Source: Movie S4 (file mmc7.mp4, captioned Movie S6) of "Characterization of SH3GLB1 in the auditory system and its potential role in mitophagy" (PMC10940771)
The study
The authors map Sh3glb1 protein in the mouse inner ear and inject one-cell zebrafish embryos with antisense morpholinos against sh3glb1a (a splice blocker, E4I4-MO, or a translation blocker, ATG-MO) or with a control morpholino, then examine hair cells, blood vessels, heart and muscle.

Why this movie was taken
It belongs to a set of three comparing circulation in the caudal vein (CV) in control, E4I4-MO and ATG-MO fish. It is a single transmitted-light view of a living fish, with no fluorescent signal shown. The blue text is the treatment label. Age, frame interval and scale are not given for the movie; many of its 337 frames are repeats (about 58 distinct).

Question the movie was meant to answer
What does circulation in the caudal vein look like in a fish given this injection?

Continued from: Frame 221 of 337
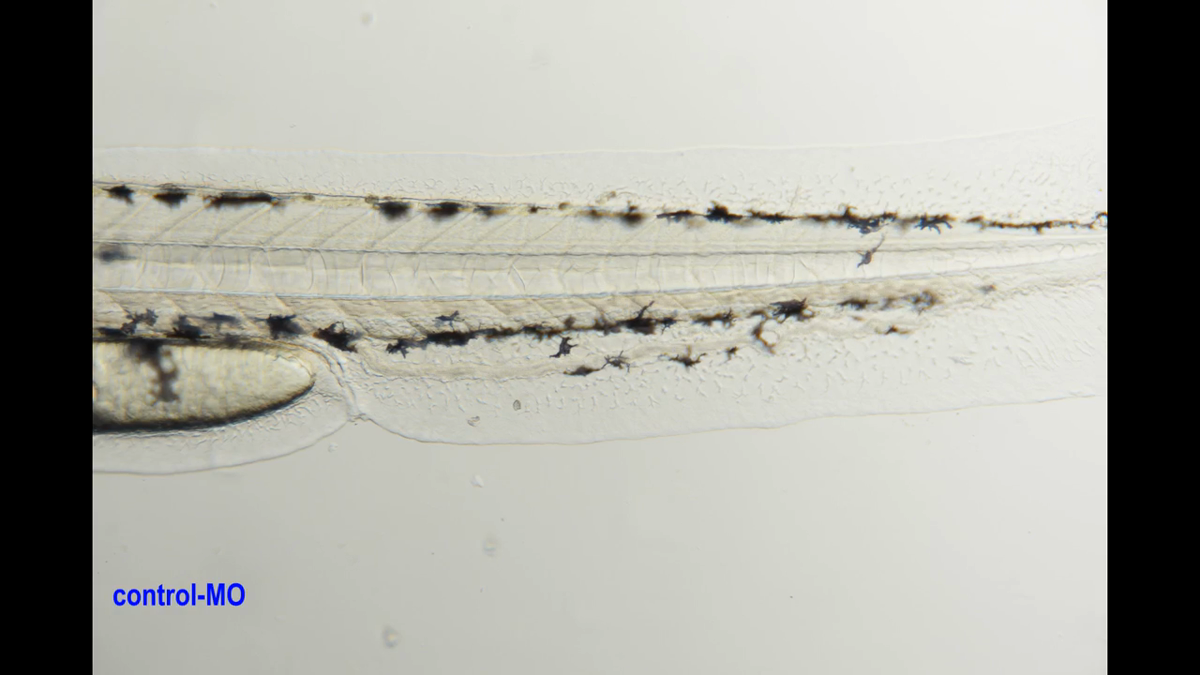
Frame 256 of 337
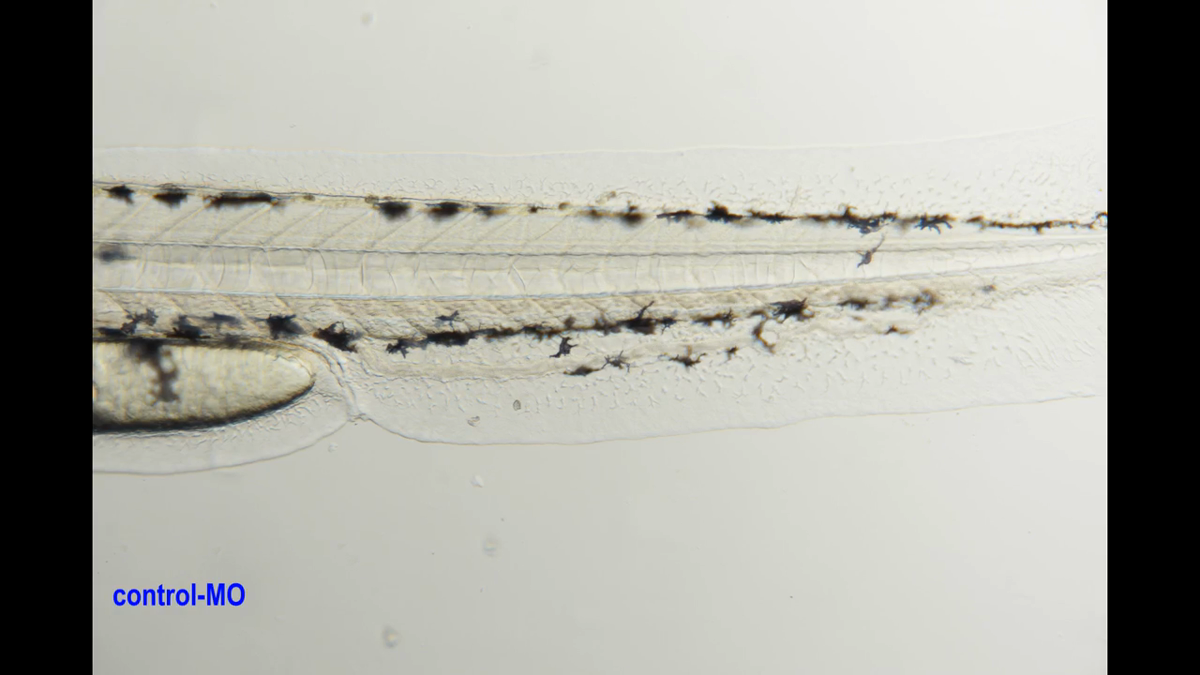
Blood keeps a steady course through the main vessels. The aortic cells are moderately grainy for several images, then sharply grainy, streaked, and sharply grainy at the end. The images probably fall midway through the beat at first and near its extremes later; because the aorta's pattern is new each time, flow does not stop during the long grainy stretch.

Two segmental vessels show opposite directions. Toward the tail, a faint cell rises from the aorta, which marks an intersegmental artery. Further forward, behind the vent, a cell descends from the dorsal vessel to mid-height in an intersegmental vein. These short loops would bring oxygen and nutrients to the muscle and neural tube on their way back to the vein.

In the lower plexus branch, another slow cell moves headward. The caudal vein keeps renewing its pattern at constant width, without pooling.

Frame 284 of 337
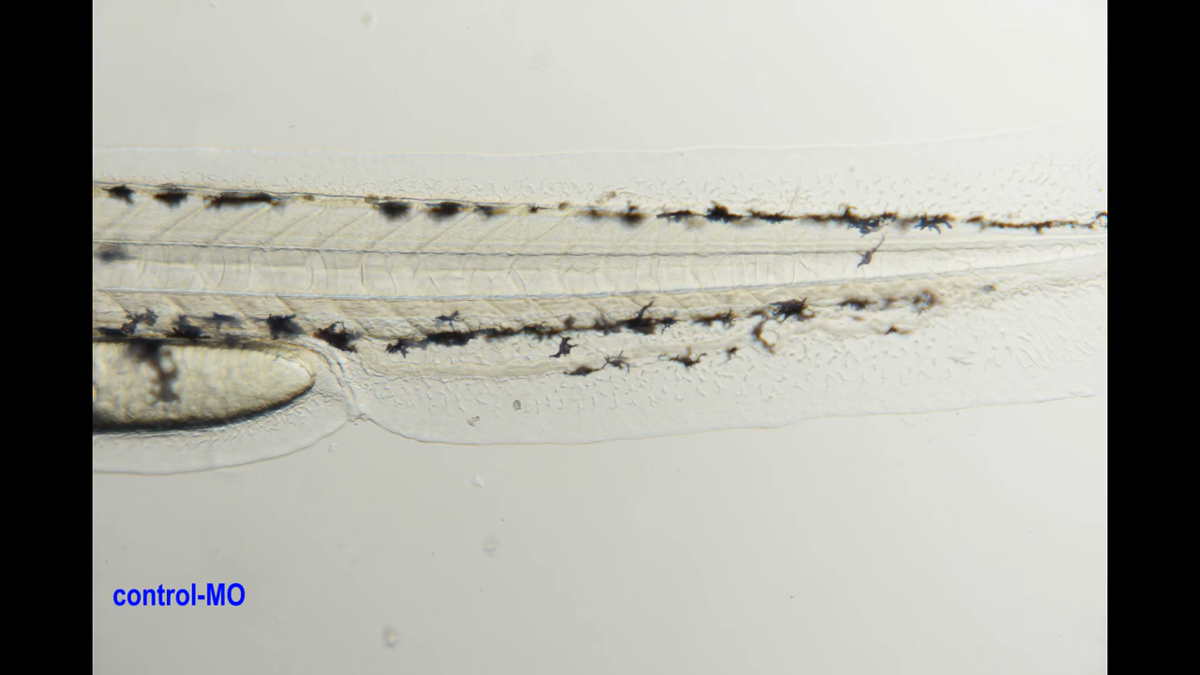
A single red cell can be followed down the intersegmental vein near the vent: it leaves the dorsal vessel and advances in every new image to about the middle of the segment. The steady descent shows that this branch is draining throughout, whatever the phase of the heartbeat.

The aorta meanwhile swings from grains to streaks, back to grains, to streaks, and to a moderate grain at the end, while the fin mesenchyme stays sharp and the muscle unchanged. Packed, stationary cells would keep one pattern, so these are moving cells seen at different speeds.

In another intersegmental vein further back, the cell that had come down from the dorsal vessel now almost stops at mid-height. It is the same kind of brief, local hold-up seen earlier in the artery next to it, and again the aorta and caudal vein flow on. The vein gathers no cells behind the vent.

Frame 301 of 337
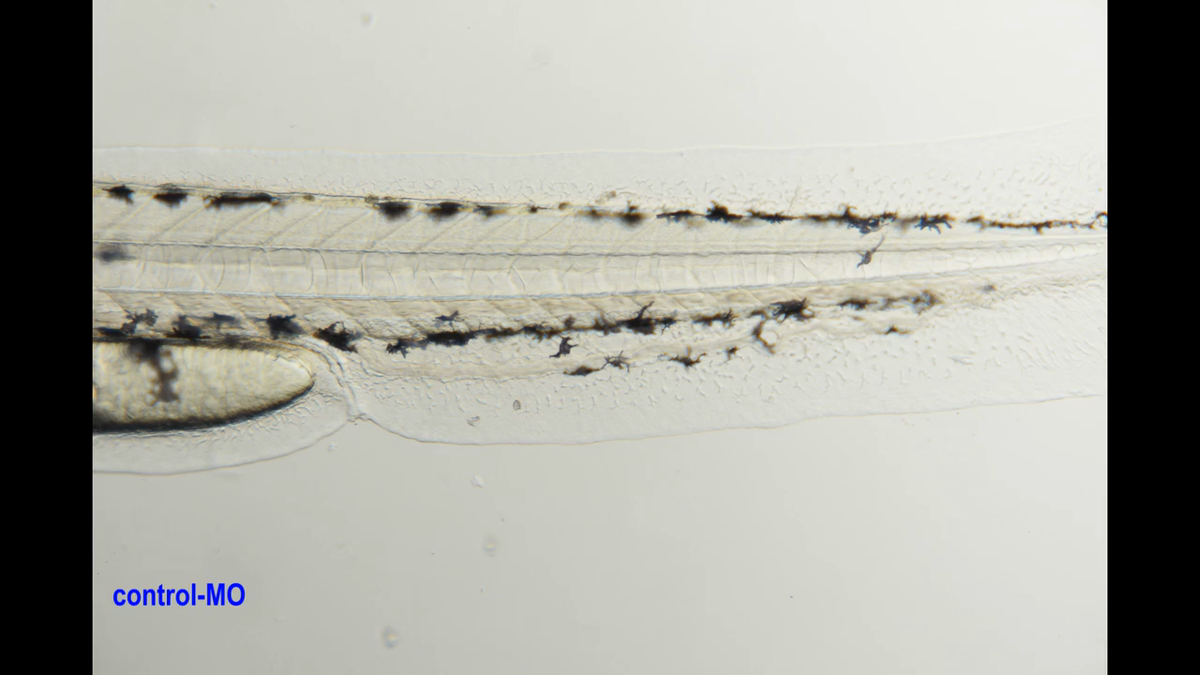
Red cells go on draining from the dorsal trunk. The cell in the intersegmental vein near the vent passes from mid-segment into the lower part of the vessel, and the one held up further back begins to creep downward again, so that second stall was also temporary.

The aorta shows a moderate, changing grain in both new images, probably because they fall between the fastest and slowest phases of the beat. The caudal vein also replaces its streaks. Near the end, a faint texture appears everywhere at once, including the dorsal muscle and yolk extension; this is the whole picture being re-encoded and says nothing about blood. The vessels had already been changing, alone, before it.

The notochord, muscle boundaries and melanophores hold still, and the vein keeps its width without pooling.

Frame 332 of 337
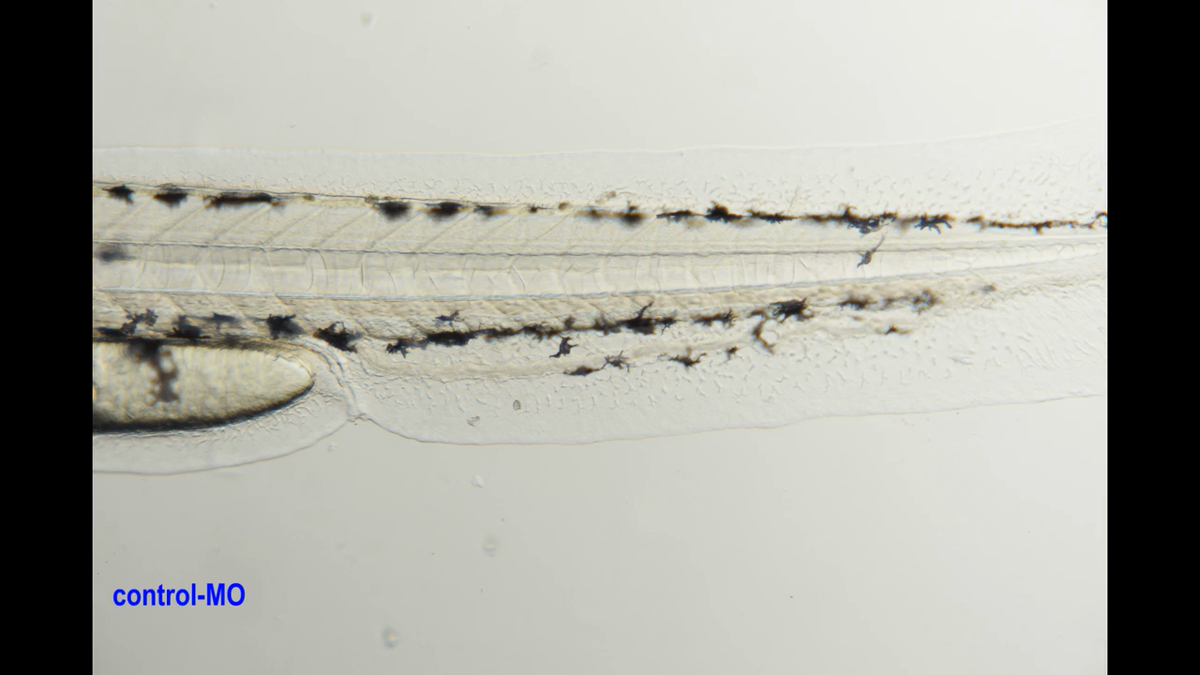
The circuit runs on unchanged to the end. Aortic red cells alternate between grains and streaks in each new image and finish grainy, while the dorsal muscle and notochord stay still. The cell followed down the intersegmental vein near the vent reaches its lower end and leaves, and a new one starts down behind it. The cell that had been held up further back also moves on.

Behind the vent, the caudal vein still replaces its streaks each time, keeps its width and holds no packed cells. Matching the vein's pattern between images over the whole movie gives a headward shift of about one muscle segment per new image, while the aorta's grains shift tailward by about half a segment in slow phases. Single pairs are too noisy to show this alone.

The movie thus supports a well-formed, still tail with pulsing arterial supply, segmental exchange and brisk venous return. It is a sound example of flow in a fish labelled control, although one fish with no scale or timing cannot set a numerical baseline.

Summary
In this zebrafish larva, probably two to three days old, blood circulates throughout the movie. The fish lies still, so movement is confined to the vessels: the aorta beneath the notochord, the caudal vein along the ventral margin behind the vent, plexus channels between them, and intersegmental vessels linking the aorta and vein with the dorsal longitudinal vessel.

From frame 1 to 332, aortic red cells alternate between distinct grains and lengthwise streaks in nearly every new image, as expected if a heartbeat drives them. New images come only about every seven frames, so the cycle, about 12 or 15 frames, is barely sampled; at real-time playback of 25–30 frames per second it would be roughly 1.6–2.4 per second, but faster rates are not excluded. The vein alternates more weakly. Single cells descend an intersegmental vein near the vent (frames 43–104, 256–311). In one intersegmental artery, two cells stall by about 111–118 and rise again at 187–201. Near frame 301 the whole picture is re-encoded, which is not biological.

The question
The movie answers it directly for one fish. Caudal vein flow is continuous: its streaks are replaced in all new images from frame 8 to 332, while the muscle and fin stay unchanged. Pooled over the movie, the pattern shifts headward by about one muscle segment per new image, and slow-phase aortic cells shift tailward. The vein keeps its width, with no pooling or bleeding. In the paper's tail movies labelled E4I4-MO and ATG-MO, no vessel shows comparable change, which fits absent or very weak flow there, although re-encoding could hide slight movement and each shows only one fish. The label is probably right: the tail movie captioned as control is labelled ATG-MO, so the captions seem shuffled. Speed in real units and heart rate remain unmeasured, because scale and timing are missing.

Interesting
1. Two red cells stop in an intersegmental artery while the aorta surges past, then restart together; a cell in the next intersegmental vein also pauses (about frames 262–290). I am confident of the stalls, but the cause, lodging or a small pressure difference, is a guess. High-speed imaging of gata1-labelled red cells with kdrl-labelled vessels would test it, and counting stalls in knockdowns would show whether they lengthen.

2. Most venous blood takes one ventral channel, with few, slow cells in the plexus. In other zebrafish the ventral branch takes over by about 48 hours and spare loops are removed until day three (PMC10706262). This fish probably is at that stage. Serial imaging of the same fish would show whether the slow channels are the ones lost.

3. Ventral melanophores behind the vent form two rows, the shorter lower one lying along the caudal vein. Migration along the vessel is a guess; age could explain it too. Imaging labelled melanophores and endothelium together over days would test it.

4. Very few melanophores lie at notochord level. The lateral stripe may still be filling, but one side view may miss cells. Counts at matched stages in uninjected and injected fish would tell.

